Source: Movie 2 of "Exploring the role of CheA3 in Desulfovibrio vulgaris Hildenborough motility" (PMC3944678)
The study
The authors disrupt genes potentially related to motility in the anaerobic sulfate-reducing bacterium D. vulgaris, including three cheA chemotaxis kinase genes, and compare the strains in soft agar plates, capillary assays, electron microscopy and liquid wet mounts.

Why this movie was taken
It is one of three wet-mount recordings, listed together as wild type, cheA3 insertion mutant, and cheA3 mutant complemented with a plasmid-borne cheA3. The file has no strain label; from file order it is probably the cheA3 mutant, but this is not certain. It is a single panel of live, unlabelled cells in liquid, with no fluorescent marker; cells appear dark on a lighter background. It was filmed with a phone camera held at the eyepiece of a Leica DM4000 microscope at 100x magnification, so the whole picture may shift or change in tint because of the camera. No clock or scale bar; real timing and frame interval are not stated.

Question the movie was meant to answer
Do cells of this strain move by themselves in liquid, and if so, which cells and how?

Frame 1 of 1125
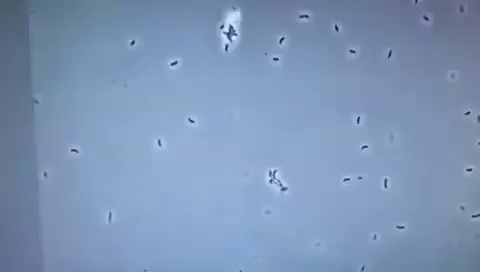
The system is a thin layer of liquid holding *Desulfovibrio vulgaris*, an anaerobic sulfate reducer whose short, curved rods are known to swim with a single polar flagellum. An ion-powered rotary motor turns the flagellum, and a chemotaxis pathway steers it. In well-studied bacteria, membrane receptors control the kinase CheA, which phosphorylates CheY, and CheY-P then binds the motor and changes how often it switches rotation. The kinase therefore governs steering, and a cell can lose it and still have a working motor. *D. vulgaris* has three CheA kinases. If this is the cheA3 mutant, as file order suggests, the recording tests whether losing CheA3 stops propulsion or leaves cells swimming with altered control.

The population is sparse and mostly single cells, dark rods with bright halos that look like phase contrast. Some are distinctly bent, as expected for a vibrio, and the longest may be preparing to divide. They point in many directions, with no shared alignment. Paler, blurred cells lie outside the focal plane, so the liquid leaves room to move in depth. Two clusters of several cells hold together, probably by adhesion. Flagella are too thin to see here, and one frame cannot separate swimmers from drifting, jiggling or attached cells.

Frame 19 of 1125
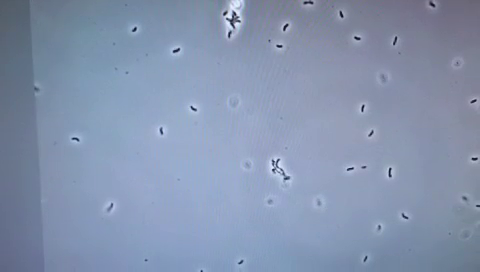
A few cells now appear to swim, while most of the population stays put. Once the shift shared by the whole picture is discounted, nearly all sharp rods and both clusters keep their spacing, so these cells are probably resting on or stuck to the glass. Two blurred cells instead travel several cell lengths in the same general direction, one on a bending path, and a third near the field margin moves the opposite way and then leaves focus. Other blurred cells hardly shift, so one uniform current is an unlikely explanation, although slow flow at particular depths is not excluded. Flagellar motors probably drive the movers, with no clear stops or reversals seen.

One curved rod turns sharply without leaving its place, then holds its new angle. Thermal jostling or a weakly attached cell turned by its flagellum could do this. If this is the cheA3 mutant, propulsion probably survives in some cells; steering remains untested.

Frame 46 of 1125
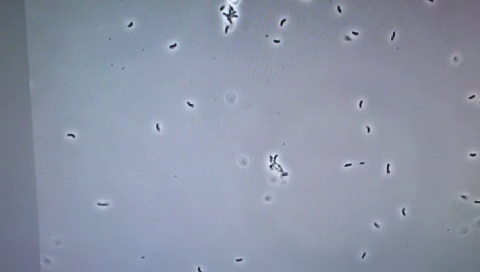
The swimming cells now show changes of direction and pace, which bulk flow alone would not easily explain. One out-of-focus cell curves toward the central cluster and slips past it at another depth; a blurred cell emerging on the far side is probably the same one, about five cell lengths from its start. Another runs toward a sharp rod, nearly stalls beside it, then moves on and comes into better focus. Neighbouring blurred cells hold position throughout. The stall could be a motor pause or switch, drag near the glass, or swimming in depth, so it says nothing firm about CheA control.

Most sharp rods keep their places, but several pivot. The long rod at the left swings from steep to nearly horizontal and sharpens as it settles into the focal plane, while a curved rod turns abruptly. These unsynchronised turns fit rotational Brownian motion or loose attachment, so pivoting alone is weak evidence of a working motor.

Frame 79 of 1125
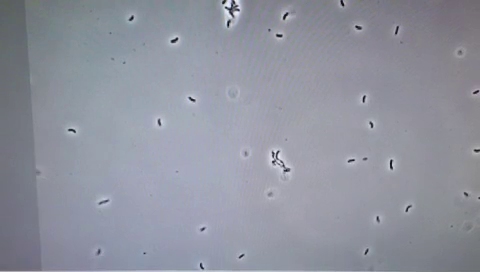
Active swimming now looks more secure, because two cells travel on quite different curved paths. The blurred cell that emerged beside the central cluster passes a similarly blurred neighbour that holds its place, runs roughly ten cell lengths away, and sharpens into a recognisable rod as it enters the focal plane. A second cell, near the left edge, first heads one way and then bends smoothly through at least a right angle. A uniform current would not produce both tracks, so rotating flagella probably drive them. In other bacteria, drag on the counter-rotating body and flagellum near a surface bends paths into arcs, which could explain this turn without any chemotactic signal.

The cell that stalled beside the sharp rod has moved away, so it was not permanently stuck. Most resting rods hold their angle as well as their place, so they are probably stuck firmly along their length. The curved rod at the lower right is different: it turns about 45 degrees more in the sense it has followed since the start, about a third of a turn in all, without leaving its site. A working flagellar motor on a tethered cell could do this; so far thermal turning is not excluded. If this is the cheA3 mutant, CheA3 is not essential for propulsion.

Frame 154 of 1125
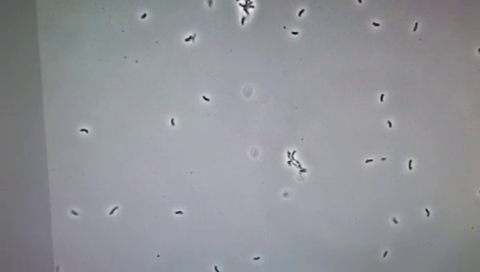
One flagellar motor now appears to reverse. A cell enters from the left margin, swims inward about six cell lengths, slows, and stops below the long rod for a few frames. It then backs out almost along the way it came, turning through roughly 160 degrees and moving faster on the way out. No turning arc is seen, and its body stays nearly aligned with the path, as expected when a polar flagellum changes rotation. In *Helicobacter pylori*, motor switching causes such reversals and the two modes differ in speed (PMC7834020). A push off the glass could also contribute, and one event does not show CheA control.

Two other swimmers trace long, smooth arcs of opposite sense. One drops from the rods near the top cluster and rises again to a resting rod about eight cell lengths from its start; the other curves through the lower left. Near a surface this sense depends on motor rotation and on which side the surface lies.

A fourth cell swims up from the lower margin, sharpens and then holds its place, so it has probably landed on the glass. The long rod swings back and forth, fitting thermal turning in a loose attachment. The lower-right curved rod adds about a third of a turn in its usual sense, which favours a motor.

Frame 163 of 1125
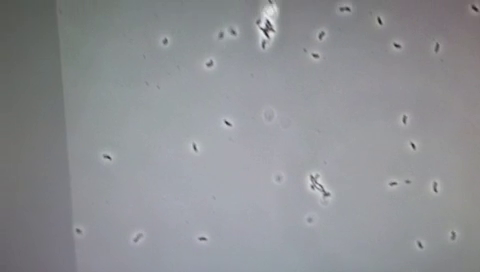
Swimming continues in only two clearly tracked cells, while the rest of the population moves only with the overall picture shift. The cell that had arced back to the curved rod near the top cluster does not stick there. It pulls away about three cell lengths, bending gradually toward another blurred cell that barely moves. Meeting a resting cell therefore did not trap it, and its motor is probably still turning.

To the left of the long rod, the second cell heads outward about two cell lengths. It is the swimmer that had curved through the lower left from the central cluster, not the cell that reversed, which had already left the field. It covers most of this early and then slows a little as it nears the field edge, while its outline turns and shortens. Its flagellum may be slowing, but the cell may instead be tilting into depth, which hides part of its travel. This does not establish a CheA-controlled switch.

The long rod keeps its angle, and both clusters stay together. The doubled, notched outlines late on are motion smear, not division.

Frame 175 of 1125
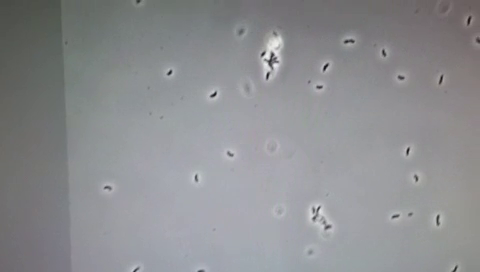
The blurred cell that the arcing swimmer approached beside the top cluster, which barely moved before, now swims as well. The pair come close and then separate in nearly opposite directions: one continues past the cluster for about four cell lengths at a fairly even pace, while the other hardly moves at first, then leaves toward the open field for about three. Other blurred cells hold their spacing to the resting rods, so flow cannot easily explain this split, and both flagellar motors are probably turning.

The late starter also loses contrast and its halo spreads, so it is leaving the focal plane. Its earlier stillness may have been a motor pause, a brief attachment, or swimming mostly in depth. The neighbour's wake might have nudged it, but such a push would fade as they parted, and this cell keeps going.

The slowing cell at the left fades and is lost at the field edge, so whether its motor stopped stays unresolved. Resting rods and clusters remain in place.

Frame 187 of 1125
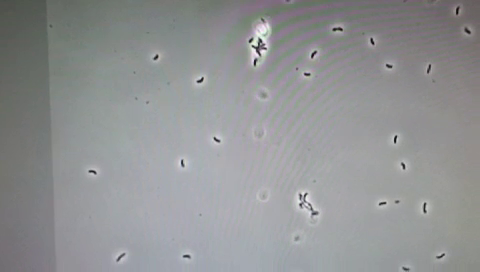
The late-starting cell keeps swimming well after its neighbour has gone, which makes a push from that neighbour's wake unlikely. At this scale viscosity stops a coasting bacterium almost at once, so its flagellar motor is probably still turning. Relative to the resting rods it covers about four more cell lengths, passing beyond the lowest rod of the top cluster with no clear stop or reversal. Its path bends gently, as expected from a body turning near a surface or from rotational diffusion, and needs no CheA-driven switch. The cell also regains a darker, more compact centre, so its earlier fading was probably an excursion in depth rather than a steady departure from the focal plane.

Its former partner continues past the top cluster and is lost at the field edge. Other blurred cells, including one only a few cell lengths ahead of the swimmer, keep their spacing to the sharp rods, again arguing against flow. The resting rods and both clusters show no convincing self-driven movement, so propulsion remains confined to a small minority.

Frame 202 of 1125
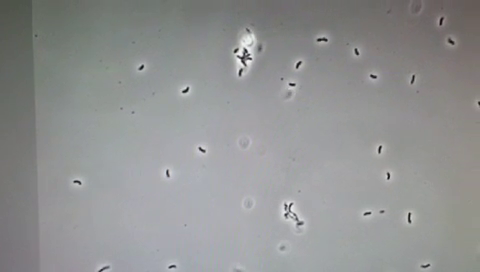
The late-starting swimmer keeps its flagellum driving it and now follows a smooth curve. Relative to the resting rods, it first heads across the open space beyond the top cluster, then bends toward the small horizontal rod, covering about five cell lengths at a fairly even pace with no stop or reversal. Rotational diffusion would make the heading wander, so such a steady bend fits better with drag near a surface, and needs no CheA-dependent switch. The swimmer reaches the rod's side still blurred, so it probably lies at a different depth and has not touched it.

A second cell enters from the field edge and runs about four cell lengths along the top cluster's flank. It may be the former partner coming back, by a reversal or a U-turn out of view, but a different swimmer is equally possible. The two movers head in roughly opposite directions, while neighbouring blurred cells hold position, so flow again explains little. Resting rods and both clusters stay put.

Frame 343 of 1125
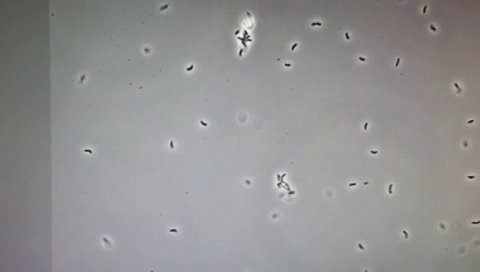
Sustained flagellar rotation now carries one swimmer through well over half a circle. It is the cell that came down the top cluster's flank, not the late starter. The late starter slides past the small horizontal rod and its neighbour, curves over toward the cluster's upper side and leaves the field early. The other cell drops from the cluster, swings out past the two resting rods to the left, turns, passes below the central cluster and rises beyond it, about 30 to 35 cell lengths in nearly equal steps. After a slight opening bend it turns only one way, with no stop or reversal. That regularity strengthens the case for circling near a surface and argues against random reorientation. If this is the cheA3 mutant, long smooth runs would fit a motor that seldom switches, but wild-type cells may do the same.

A second swimmer comes up from the lower right, bends around the paired rods and reaches the central cluster, turning in the same sense. Blurred cells also change places at the upper left, where their paths are uncertain.

Most resting rods hold their angle. The curved rod right of centre is an exception, swinging most of a turn within a few tens of frames and then stopping again. A rod at the upper left looks compact and blurred, probably tipped toward end-on, as if held at one pole.

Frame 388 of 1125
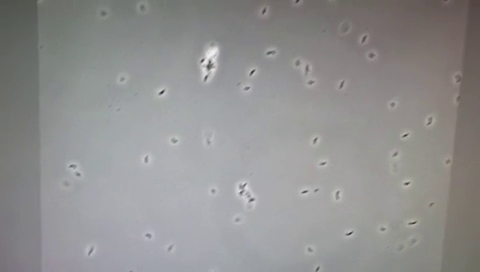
Several flagellar motors are driving cells at once, most clearly near the central cluster. One blurred swimmer crosses from beside the paired rods over the cluster's upper side, sharpens, then turns upward toward a very faint, resting cell. It covers about ten cell lengths without a clear stop, but bends first one way and then the other. Unlike the one-sided loop seen earlier, this fits a changed motor direction or surface influence as it shifts depth; rotational diffusion or the cluster's disturbance could also do it, so it is not evidence of a CheA-driven switch.

A second swimmer leaves the cluster's lower side on a straighter path of similar length, also coming toward focus. Two blurred cells end beside the horizontal rod at the left, though their tracks are less certain, and one near the top moves more slowly between resting rods.

The elongated cell at the lower left swings through vertical while staying put, consistent with loose tethering. The resting rods' softened, pointed outlines at the end reflect focus or motion blur, not a shape change.

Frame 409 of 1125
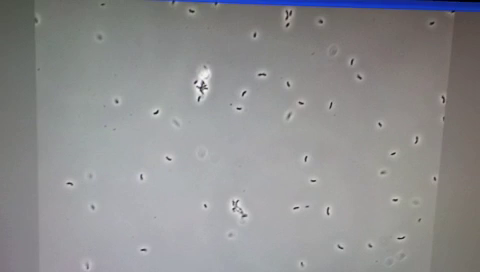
Two flagellar motors carry their cells past resting neighbours without either swimmer being captured. The swimmer that had turned up toward the very faint cell runs straight over it without lingering and heads for the rod left of the top cluster. It covers about six cell lengths at an even pace, while the faint cell remains as a pale ring, so the two probably lay at different depths and this motor kept a constant output.

To the right of the top cluster, a second cell slides alongside a resting rod, blurs, and emerges on the far side about three to four cell lengths on, at little more than half that pace and without a clear stop. Lower motor torque, drag near the glass or travel partly in depth could explain the difference without a CheA signal. At the left, the two cells beside the horizontal rod meet and then part, one upward and one downward, so local flow cannot be carrying both; which is which is uncertain where they cross.

Many previously soft cells become crisp curved rods together through refocusing; they are not swimming into view. One long rod keeps a waist even when sharp, so it may be dividing.

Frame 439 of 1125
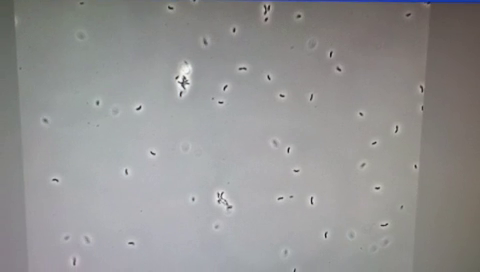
Flagellar motors are now driving at least four cells on different courses, so active swimming is clear even though most cells stay put. The swimmer nearing the curved rod left of the top cluster passes over it without stopping, fades into a pale ring and emerges on the far side, covering about seven cell lengths. It therefore probably runs at another depth. Its path rises and then bends down in one smooth arc, as surface drag would produce.

To the left, two blurred cells that began a few cell lengths apart run in nearly opposite directions: the horizontal rod's former partner heads up and outward for about eight, sharpening late, and the other heads down for about five. A local current would not split them like this.

The cell beyond the top cluster that had slid past a rod keeps a steady course toward another, briefly in focus. A further cell comes in from the upper margin. No clear reversals appear, so CheA-dependent switching remains untested.

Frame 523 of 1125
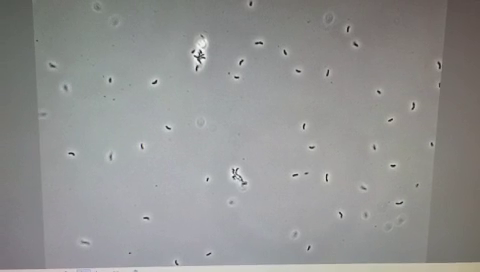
Three flagellar motors now hold nearly constant output, each at its own level. The swimmer that passed over the curved rod beside the top cluster did not continue outward. It loops back under that rod, climbs the cluster's flank and turns outward again, in the same sense as its earlier arc, to end as a faint ring near a resting one. This closes a circle roughly ten cell lengths across, supporting surface-guided circling.

A second cell, probably the one from the upper margin, sweeps down and around the same cluster, bending the opposite way. It covers some 25 to 30 cell lengths in even steps and sharpens late. The opposite turns could reflect opposite motor rotation or different surfaces.

Right of the central cluster, a third slips past two resting rods at about half that pace, without stopping. Differences in motor torque, drag or travel in depth could explain this.

None of the three clearly reverses; most other cells stay put.

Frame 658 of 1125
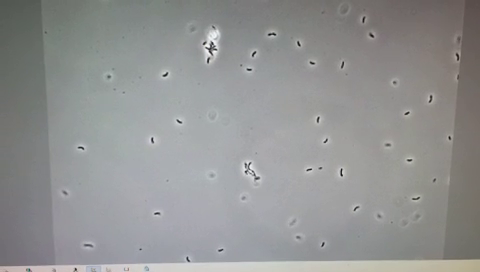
Several flagellar motors keep driving cells, and one swimmer abruptly changes direction. The fast cell that had swept around the top cluster halts near the left margin, backs up about one cell length with its body still on nearly the same line, then leaves upward on a new heading. A short motor reversal fits this better than a smooth surface turn, although another swimmer passing close by could have disturbed it.

The looping swimmer continues its circle, comes back beneath the top cluster, slips between two resting rods and is lost against the cluster's flank. Another blurred cell crosses the open field past the central cluster and bends around the top cluster in the same sense, about 30 cell lengths in even steps. Right of centre, a further swimmer crosses the resting rods, curves over and descends without an obvious stop.

At the left, a cell rises from the lower margin, holds beside the long rod for about 30 frames, passes over or under it, and then swims off upward. Brief adhesion could explain the wait; it did not reverse.

A rod at the upper left creeps slowly and goes in and out of focus, fitting a loosening attachment rather than propulsion. The lower-right curved rod turns about 250 degrees further in its usual sense while nearby rods hold their angle, so a tethered motor is now the likeliest cause.

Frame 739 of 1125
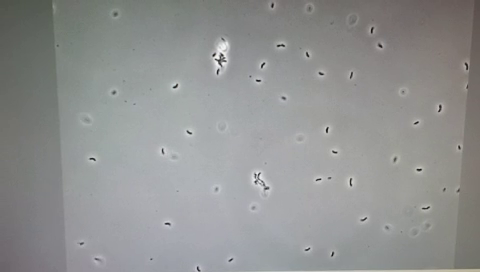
Flagellar motors now send two cells around the top cluster in arcs of the same sense. The blurred swimmer that had reached the cluster's far side keeps bending down around it and recrosses the open field in even steps, about 20 cell lengths, without stopping. A second emerges from behind the cluster, swings wider, passes the rod to the left, slips under the cluster and sharpens as it nears the focal plane. Matching turns in separate cells fit surface-guided circling better than independent CheA-driven switches.

Near the left margin, the swimmer that had left the long rod stops for about ten frames and turns end-on. It then leaves in nearly the opposite direction before curving up to a resting rod. This is a stop and sharp reorientation; a motor reversal or a brief pivot on the glass could produce it. Other cells meet nearby and then part in different directions, which flow would not produce.

Among resting cells, the curved rod at the lower right turns about half a revolution in the sense it has kept all along, while most neighbours hold their angle. Thermal rotation should wander both ways, so a slow motor turning a tethered body is the better explanation. Its motor has apparently not switched for long. A blurred neighbour swings back and forth, as thermal turning would.

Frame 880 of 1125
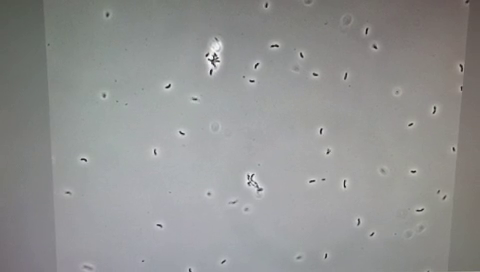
One swimmer now stops for a long time beside a resting rod right of centre and then swims again. Two cells cross close to that rod; the sharper one continues down past the central cluster toward the lower margin, about 25 cell lengths in a long curve, while the blurred one halts just above the rod. It stays there for roughly 85 frames with little drift, sharpens, spreads into a faint ring, then leaves upward and reaches the upper rods as a faint cell. Its flagellum was therefore not lost: a motor pause or a reversible attachment could explain the wait, and its departure roughly continues its arrival, so it is not a reversal.

Other motors keep working. One cell runs up the top cluster's left flank to the field edge, another sweeps along the bottom to the central cluster, and cells at the left keep changing places.

A blurred cell at the lower right sharpens with only slow sideways drift, more like settling toward the glass than swimming. Its neighbour, the curved rod, keeps turning in one sense through about 290 degrees, at roughly the same rate as before. The curved rod right of centre instead jumps both ways between long rests, so loose attachment alone does not give such steady rotation.

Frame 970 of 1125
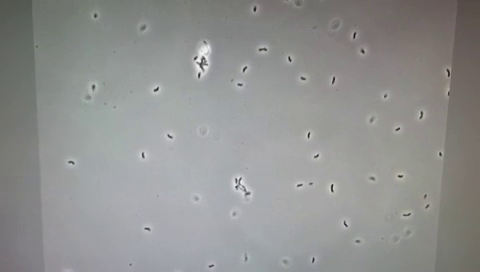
At least four flagellar motors keep driving cells now, with no clear stops or reversals, and the longest run comes from a blurred swimmer near the central cluster. This cell slips beneath the cluster, dips, then arcs up between the resting rods to its right, covering about 25 cell lengths, mostly in similar steps, as expected from a motor at nearly constant output.

A second swimmer leaves the top cluster's lower flank and bends the opposite way, passing the central cluster and a resting blurred cell on a straighter path of about 20 cell lengths, fastest midway. At the left, two more separate: one curves up to a resting cell, the other turns down and out. These opposite bends fit surface-guided swimming, with no CheA-driven switch needed.

The faint cell near the upper rods sharpens and swims out toward the upper margin. It is the cell that had waited right of centre, so its motor works again after the long halt. Most sharp rods hold both place and angle, while the curved rod at the lower right keeps turning the same way, nearly half a revolution more.

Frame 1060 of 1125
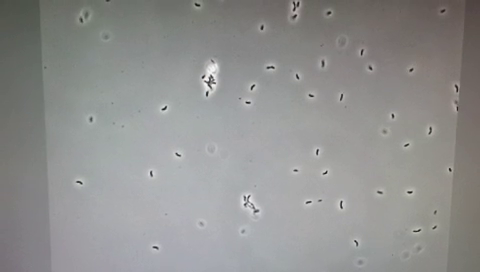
Flagellar motors carry several cells along different sustained courses on the right side. The blurred swimmer that had arced up between the right-hand rods does not rest there: it keeps rising, passes between the upper rods and the faint ring above them, and leaves at the upper margin. A different cell, already in view at that margin, descends into the open space to the left at about half the pace. Passing close to a resting rod and the ring did not capture the first. Another enters from the right margin, crosses among the resting rods for about 20 cell lengths, and ends sharp beside the curved rod right of centre. A further cell follows inward more slowly and ends near where the first began the interval, so an occupied site need not mean a cell stayed there.

At the upper left, one cell leaves its blurred partner and climbs outward, while another passes it heading toward the left margin, so flow cannot explain both. The sharp resting cell they pass softens into a ring with little sideways travel, probably tilting or loosening into depth. No clear reversals appear in this stretch. Most rods hold still, and the lower-right curved rod adds about another half turn in its usual sense.

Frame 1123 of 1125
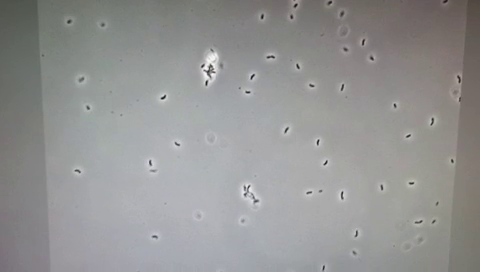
At least five flagellar motors are driving cells as the recording closes, on courses too different for flow. The cell that ended sharp beside the curved rod right of centre had not settled: it recrosses the open field to the top cluster's flank, about 14 cell lengths in nearly equal steps, as expected from a motor at constant output. Another, probably the one descending from the upper rods, passes a resting rod and comes into focus about 10 cell lengths on. A slower blurred cell on the right climbs toward those upper rods.

At the left, a swimmer enters from the margin, slips past the horizontal curved rod and reaches a curved rod further in. One of the upper-left pair passes a blurred neighbour and bends away, slowing for a while.

No clear reversal appears in this last stretch. The lower-right curved rod goes on turning in its usual sense for most of it, jerks back by roughly 35 degrees near the end, and then starts turning forward again, so its usual sense has not changed for good. Most other rods hold place and angle. If this is the cheA3 mutant, propulsion survives without CheA3 in a minority of cells; whether steering is altered needs comparison with wild type.

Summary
*D. vulgaris* is known to swim with a single polar flagellum turned by a rotary motor. In other bacteria, CheA kinases adjust motor switching through CheY-P, so propulsion can survive when steering is lost. In this sparse population, most sharp rods and both clusters kept their places from frame 1 to 1123, and about four-fifths of the resting rods that could be followed also kept their angle. A minority swam, on average about four tracked cells at once. Movers appeared by frame 19, and by frame 79 two different curved tracks made active swimming likely. Near frame 131 one cell stopped and backed out almost along its own path, a probable motor reversal; sharp direction changes near frames 527 and 667 may be others. Another swimmer landed near frame 107 and stayed to the end, while one waited about 85 frames beside a rod (about 765 to 851) and then swam off. One swimmer could be followed for about 400 frames, through more than two full turns in mostly one sense. Throughout, a curved rod at the lower right turned in place in one sense, about 180 frames per turn, like a tethered cell driven by its motor.

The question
Yes: some cells of this strain move by themselves in liquid, and the movie answers that part clearly. The swimmers are single cells, often blurred because they travel above or below the resting rods. They make long, smooth, mostly even runs, commonly in arcs. Frames 79, 175–187, 439, 523 and 1123 show it best, because cells take different courses while neighbours hold position, which flow cannot explain. A stuck cell can also have a working motor, as the steadily turning rod suggests; irregular pivoting in a few other rods is not such evidence. The movie only partly answers how cells move: flagella, motor direction and true speed cannot be seen. If this is the cheA3 mutant, CheA3 is not essential for propulsion, and the probable reversal suggests that it is not essential for changing motor direction either. Any steering defect needs comparison with wild type.

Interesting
First, one attached rod turned steadily through more than five turns with only brief jerks, while most neighbours did not turn. I am fairly confident a torque drives it, and a tethered flagellum is the likeliest source. It would then report a motor that rarely switches, beside a swimmer that did reverse. Tethering many cells of each strain by flagellin antibody and counting switches would test whether CheA3 changes that rate.

Second, swimmers curve steadily, and both turning senses occur (frames 154, 343, 523). Near glass, *Helicobacter pylori* circles one way when the flagellum pushes and the other way when it pulls (PMC7834020), so opposite arcs here could mean opposite motor rotation or opposite surfaces. Focus-controlled 3D tracking with stained flagella would separate these.

Third, swimming and resting are partly interchangeable: one cell landed for good, one waited and left (frames 107, 880). Reversible adhesion, motor pauses or oxygen stress in an anaerobe could explain this, and the cause is a guess. *D. vulgaris* biofilms are protease-sensitive (PMC11784015), so protease, non-stick glass and sealed anoxic mounts would be good tests.

